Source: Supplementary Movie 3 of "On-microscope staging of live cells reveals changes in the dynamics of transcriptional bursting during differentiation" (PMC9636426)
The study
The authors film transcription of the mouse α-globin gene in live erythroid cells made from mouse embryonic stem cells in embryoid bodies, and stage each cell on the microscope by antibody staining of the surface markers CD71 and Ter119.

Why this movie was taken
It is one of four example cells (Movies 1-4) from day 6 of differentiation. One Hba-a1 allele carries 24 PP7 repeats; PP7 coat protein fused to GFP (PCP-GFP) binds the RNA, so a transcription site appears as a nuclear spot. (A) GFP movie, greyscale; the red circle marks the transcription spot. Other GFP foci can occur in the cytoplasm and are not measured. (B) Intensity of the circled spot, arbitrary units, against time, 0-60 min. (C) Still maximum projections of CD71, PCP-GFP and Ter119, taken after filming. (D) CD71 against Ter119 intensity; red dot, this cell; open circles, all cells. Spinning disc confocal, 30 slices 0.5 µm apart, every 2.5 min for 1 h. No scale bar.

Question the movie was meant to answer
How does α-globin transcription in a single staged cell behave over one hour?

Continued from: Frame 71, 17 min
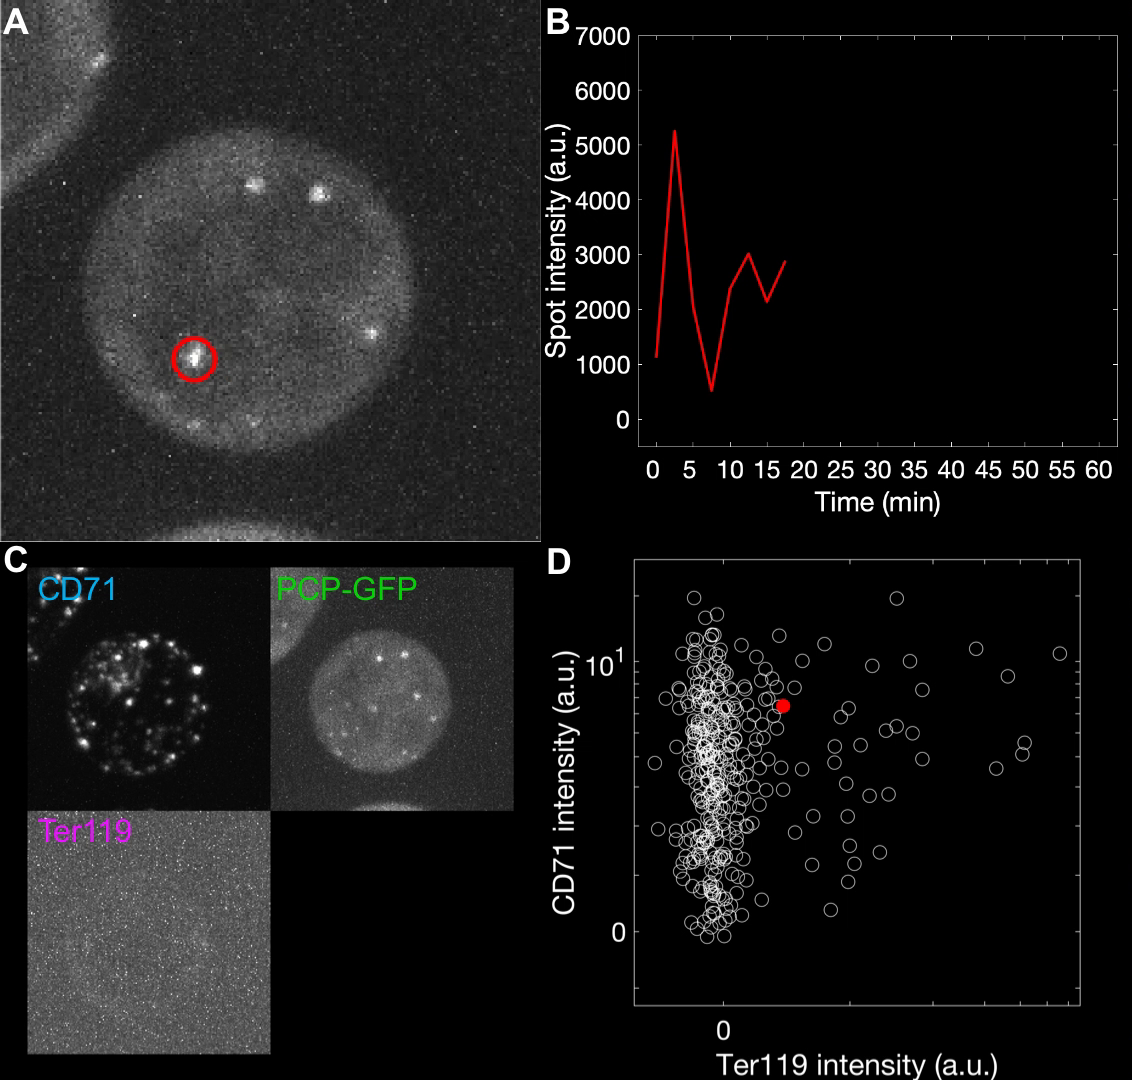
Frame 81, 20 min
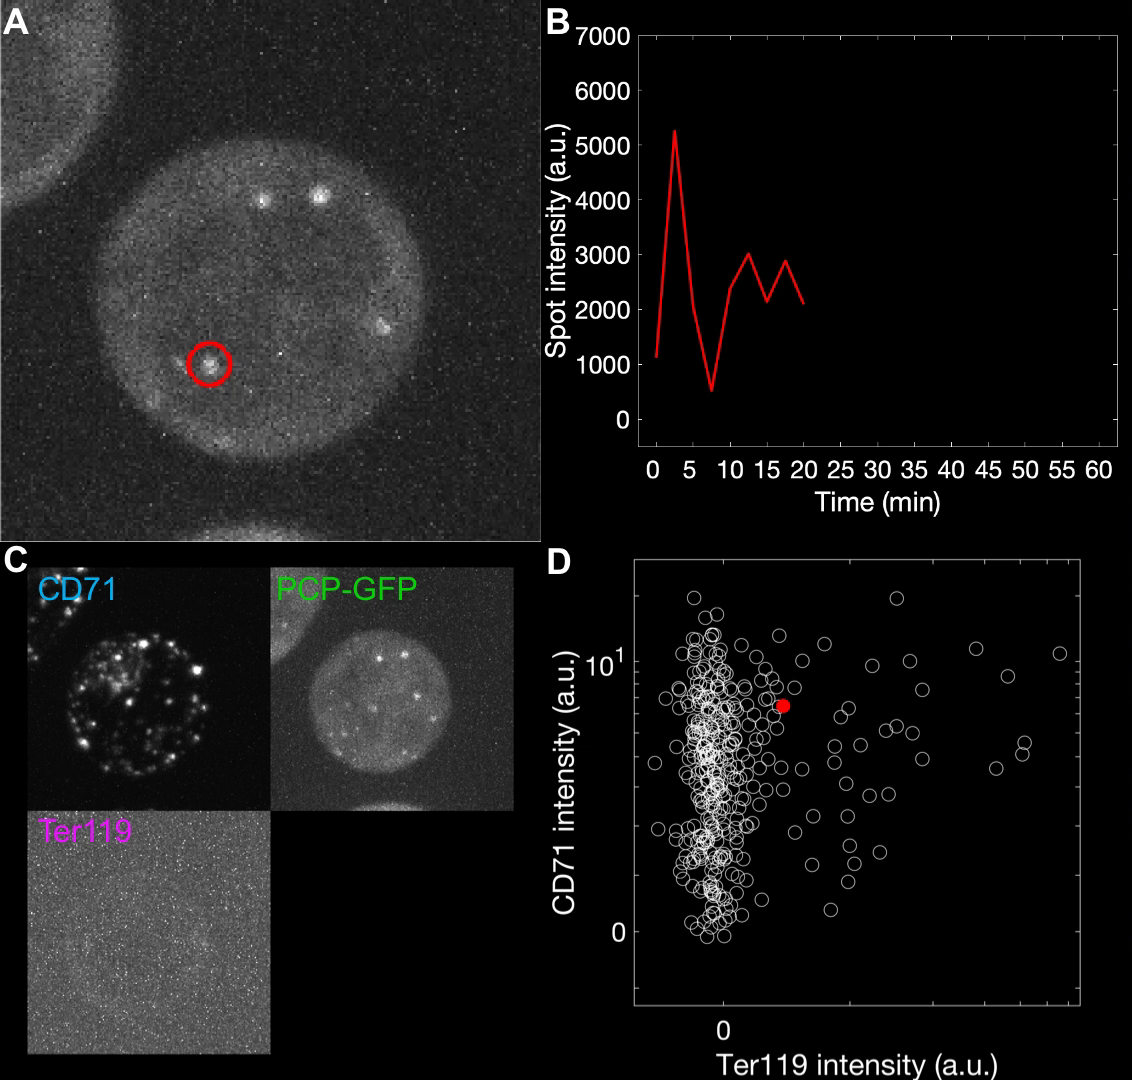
The α-globin allele is still in its second active period, but it now holds less RNA and loading may be slackening. Nascent RNA falls by more than a quarter, from roughly 2,900 to 2,100 units. The plotted value only matches the low at 15 min, yet the focus itself is about a third fainter than it was then. Five successive samples lie between about 2,100 and 3,000. Since transcripts seem to leave within minutes, polymerases must have kept initiating for much of the past 10 min, longer than the whole first pulse. The alternating rises and dips could be small groups of polymerases loading and clearing, partly blurred by measurement variation; sampling every 2.5 min cannot separate them, and one fall cannot show whether the pulse is ending.

The transcription site is now rounder, so the earlier elongation was transient, which further weakens the idea of stably separated sister alleles. A faint focus lies beside it, about a tenth of a cell diameter away. It might be released RNA, but a cytoplasmic particle passing above or below the nucleus is equally possible. Two weak foci at the nearby cell edge have faded, while the three brighter peripheral ones persist.

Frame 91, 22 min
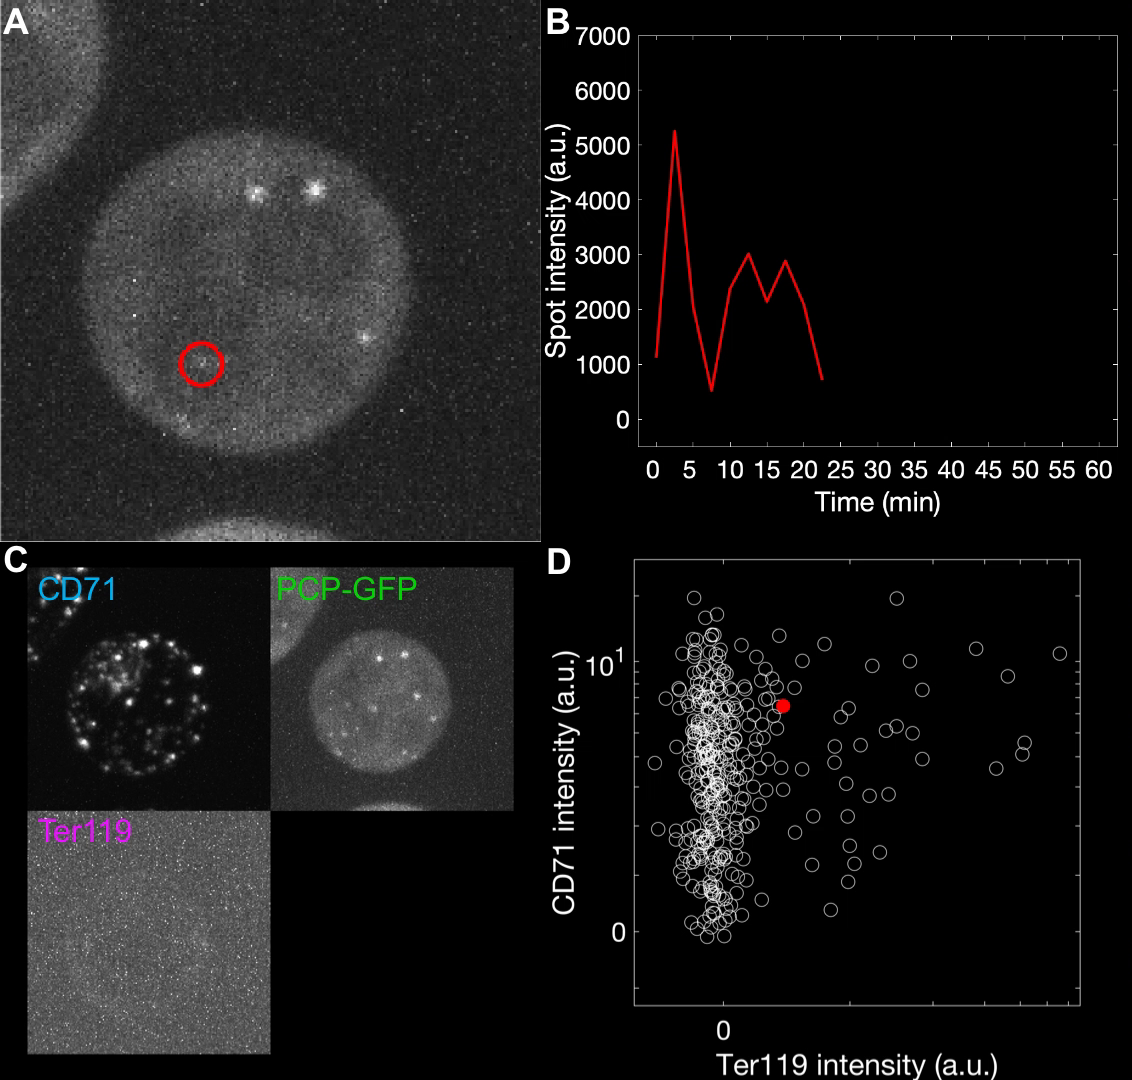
The α-globin allele has ended its second active period and nearly emptied again. Nascent RNA falls about two-thirds, from roughly 2,100 to 720 units, leaving a faint speck in the nucleus, close to the 7.5 min low and below the opening level. The loss per step matches the first collapse (60% and 75%), as expected if initiation largely stopped and finished transcripts left at a similar pace. This strengthens the view that RNA stays at the gene for only minutes, so the preceding plateau needed repeated initiation. The fainter site at 20 min was probably the start of this shutdown.

The two pulses thus differ in height and duration but clear similarly, probably because their differences lie in how polymerases are loaded. The two bright peripheral foci persist, arguing against bleaching or general focus loss. The faint neighbour is no longer visible; its identity remains unresolved.

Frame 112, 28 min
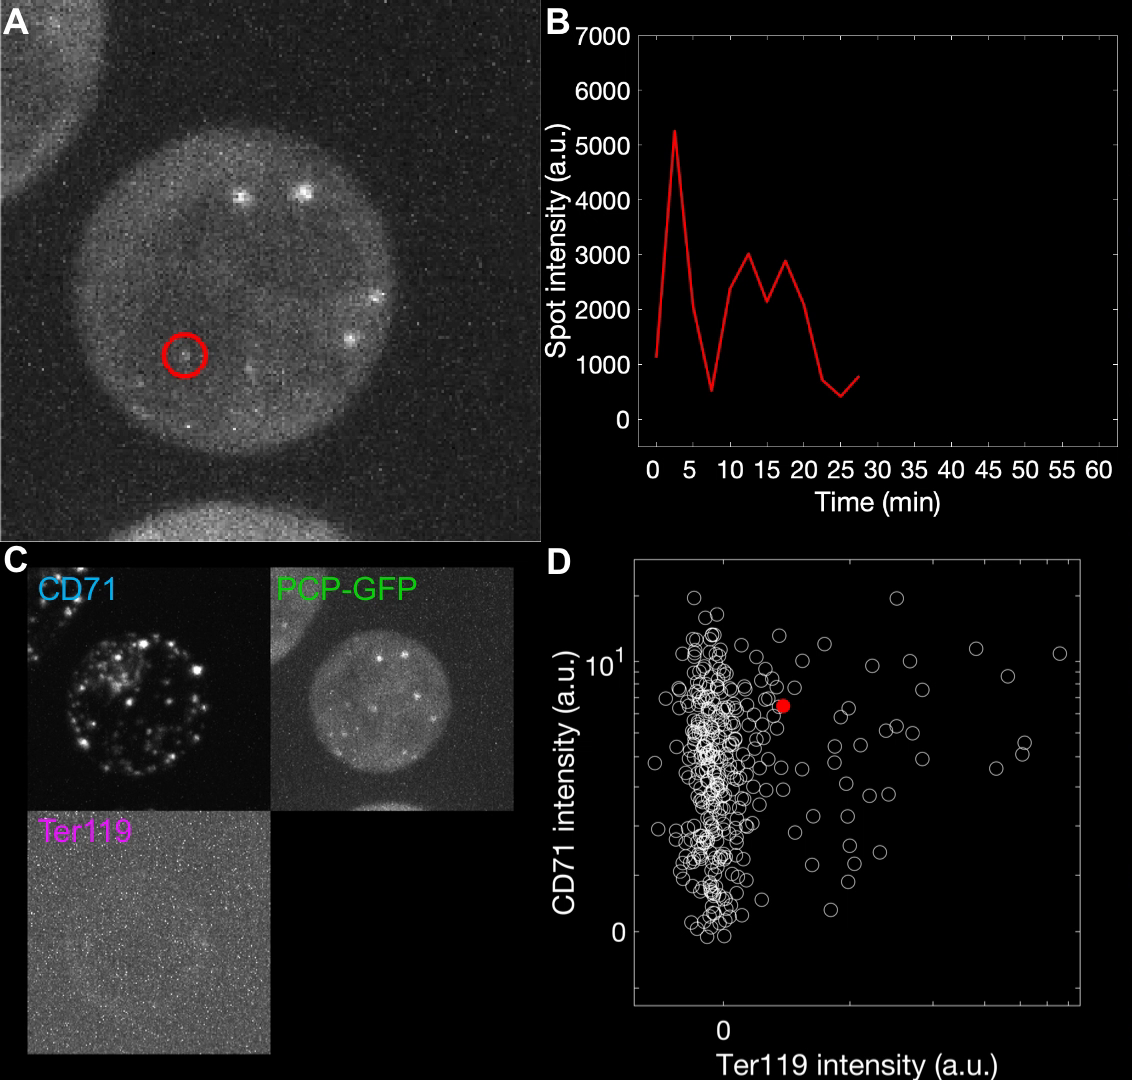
The α-globin allele is now in a longer pause. Nascent RNA sinks from about 720 to 420 units at 25 min, the lowest reading so far, then edges up to about 780. At the minimum no focus can be seen at the site, whereas a smudge remained at the 7.5 min low of 520, so the gene is probably emptier now than it was then. Empty sites in other cells of this study read about zero, so the plot seems already to exclude unbound PCP-GFP; 420 units could be a last transcript or measurement variation, which is probably a couple of hundred units. The faint speck that has now returned could be one or a few new transcripts, and it is too small to call a third pulse.

Three successive samples below 1,000 contrast with the single low point of the first pause, so the off periods vary as the pulses do. Probably the promoter must pass through a slower step before polymerases load again, such as losing and regaining transcription factors or enhancer contact, but the movie cannot show which.

The peripheral foci stay bright and another appears at the cell edge, so the silence is specific to the gene.

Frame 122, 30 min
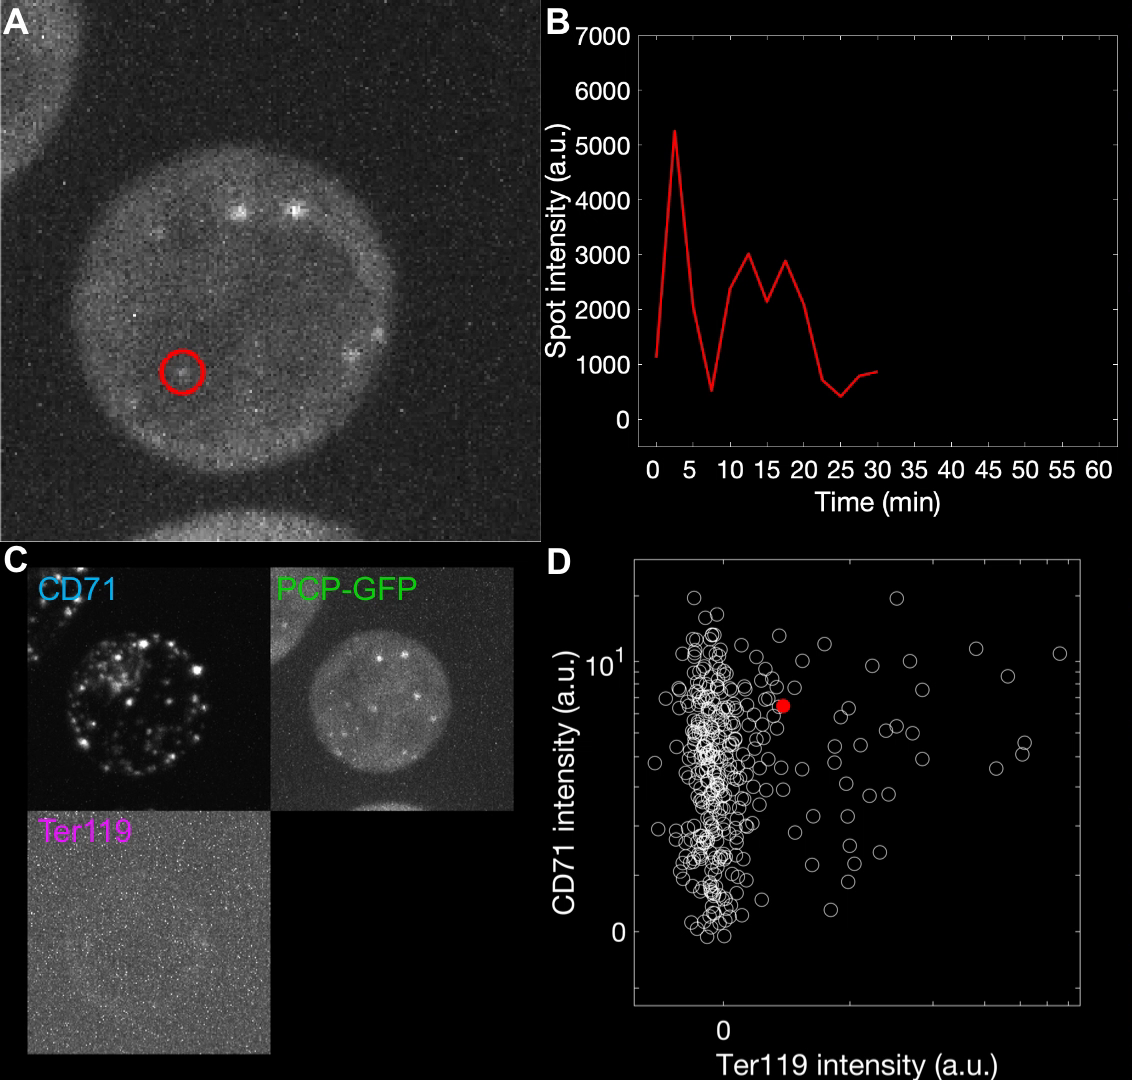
The α-globin allele stays in its low state, with no clear change: nascent RNA is about 870 units, against 780 before, a difference within measurement variation. The pause, if counted from 22.5 min, now spans four samples below 1,000.

A faint focus is nevertheless visible at the gene for a second sample running, at about twice the 25 min minimum. Because transcripts seem to leave within minutes, this slightly favours an occasional polymerase starting over pure noise, though one slowly released RNA could look the same. The low state may therefore be leaky rather than fully silent. The jump from 520 to 2,350 units that ended the first pause has no counterpart here, so the promoter has probably not returned to repeated loading.

The two brightest peripheral foci persist, while the pair at another part of the cell edge has dimmed, probably as those particles move out of focus.

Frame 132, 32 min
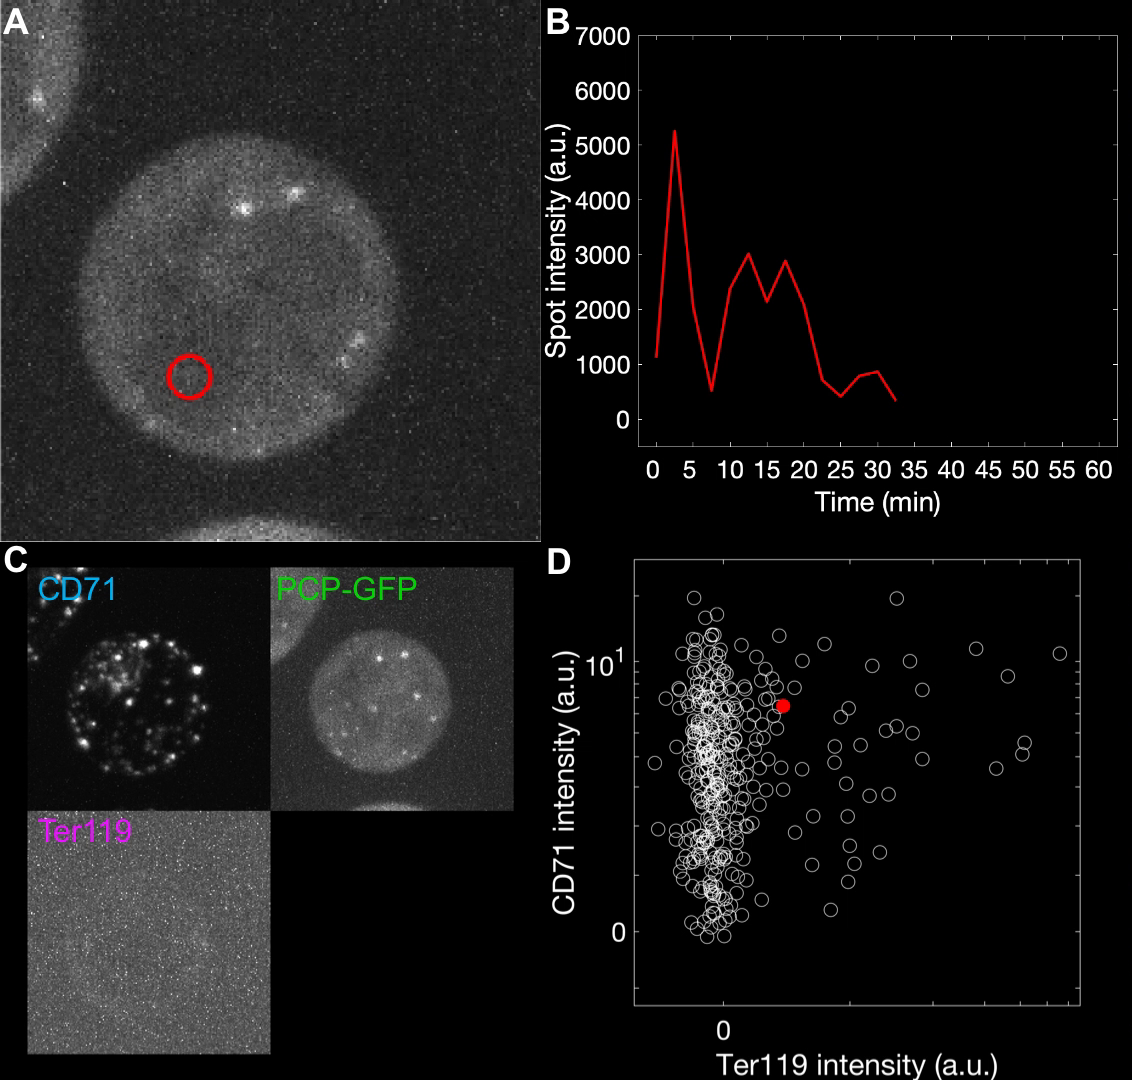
The α-globin allele is empty again, and the long pause continues. Its signal falls from about 870 to 330 units, the lowest reading yet, and no focus can be seen at the expected site in the nucleus. The weak signal at 27.5 and 30 min was therefore not the start of a third pulse. It stood roughly twofold above the two emptiest readings (420 and 330), and a faint focus was visible both times, so one or a few transcripts probably appeared and left within minutes, although noise remains possible.

The low state has now lasted about 10 min over five samples, far longer than the first pause. The promoter probably remains in a state where an occasional polymerase may start but repeated loading does not follow.

Peripheral foci remain visible, so the loss is again specific to the gene. A focus is again visible in a neighbouring cell, as it was at several earlier times, but its identity is unknown.

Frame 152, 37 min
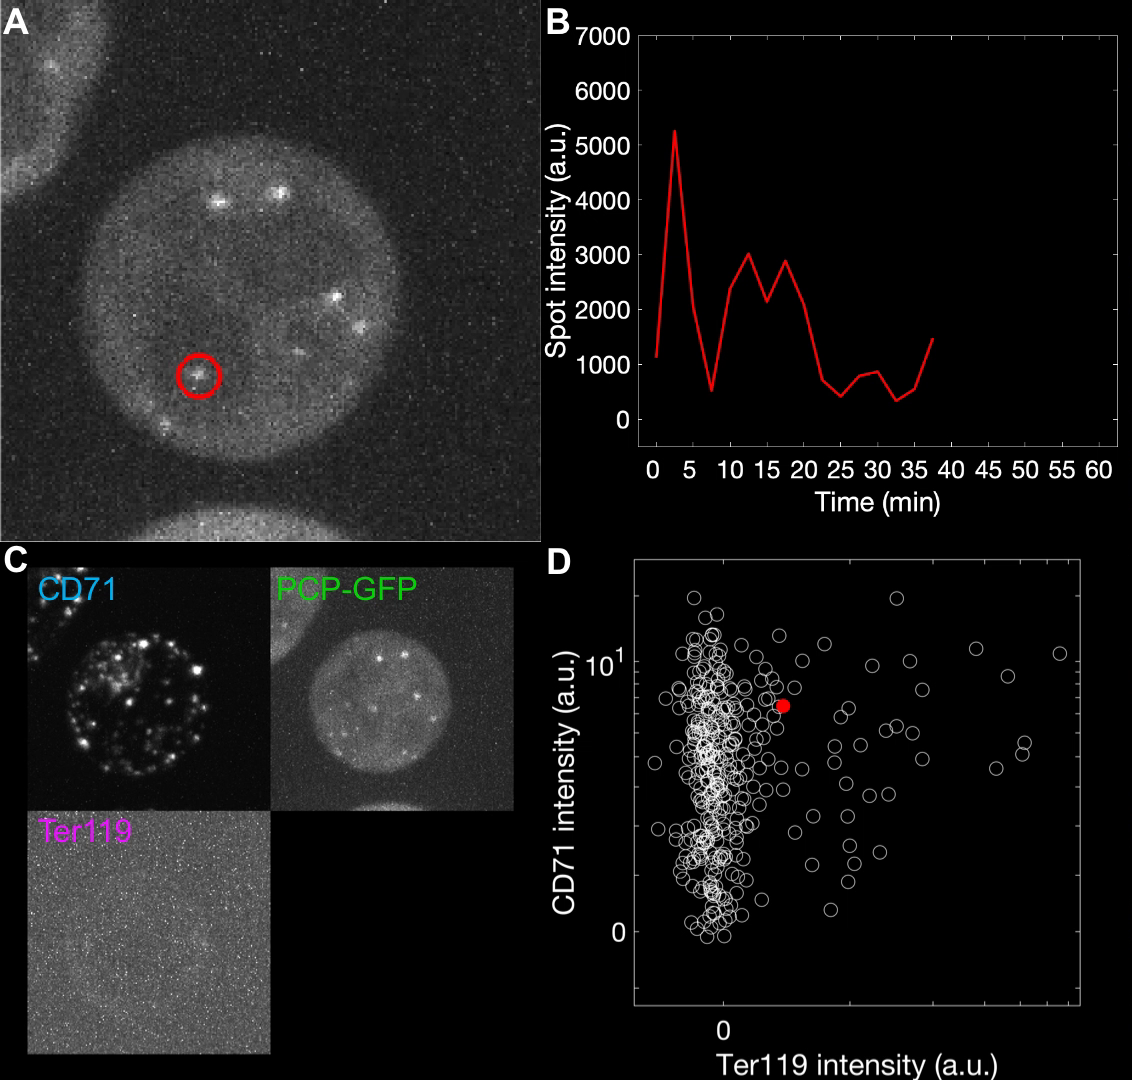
The α-globin allele is leaving its long pause and loading polymerases again. At 35 min the trace shows only a small rise, from about 330 to 550 units, but a compact focus is already back at the gene, brighter than the specks at 27.5 and 30 min. Nascent RNA then nearly triples to about 1,480 as the focus strengthens. It now exceeds the weak 27.5-30 min signal and the opening level, so several transcripts have probably started, but one high sample cannot yet separate a third pulse from a brief cluster of starts.

The trace stayed below 1,000 for six samples, about 12.5 min, though the returning focus suggests that the gene restarted between 32.5 and 35 min. Its silence was therefore reversible, not shutdown of the locus. This rise is slower than the first two (about 930 units in the last step, against 4,100 and 1,800), probably because fewer polymerases started close together.

The edge pair also brightens and a faint focus of unknown identity appears deeper inside, so better focus may contribute. The other bright pair changes less, however, making focus an unlikely full explanation.

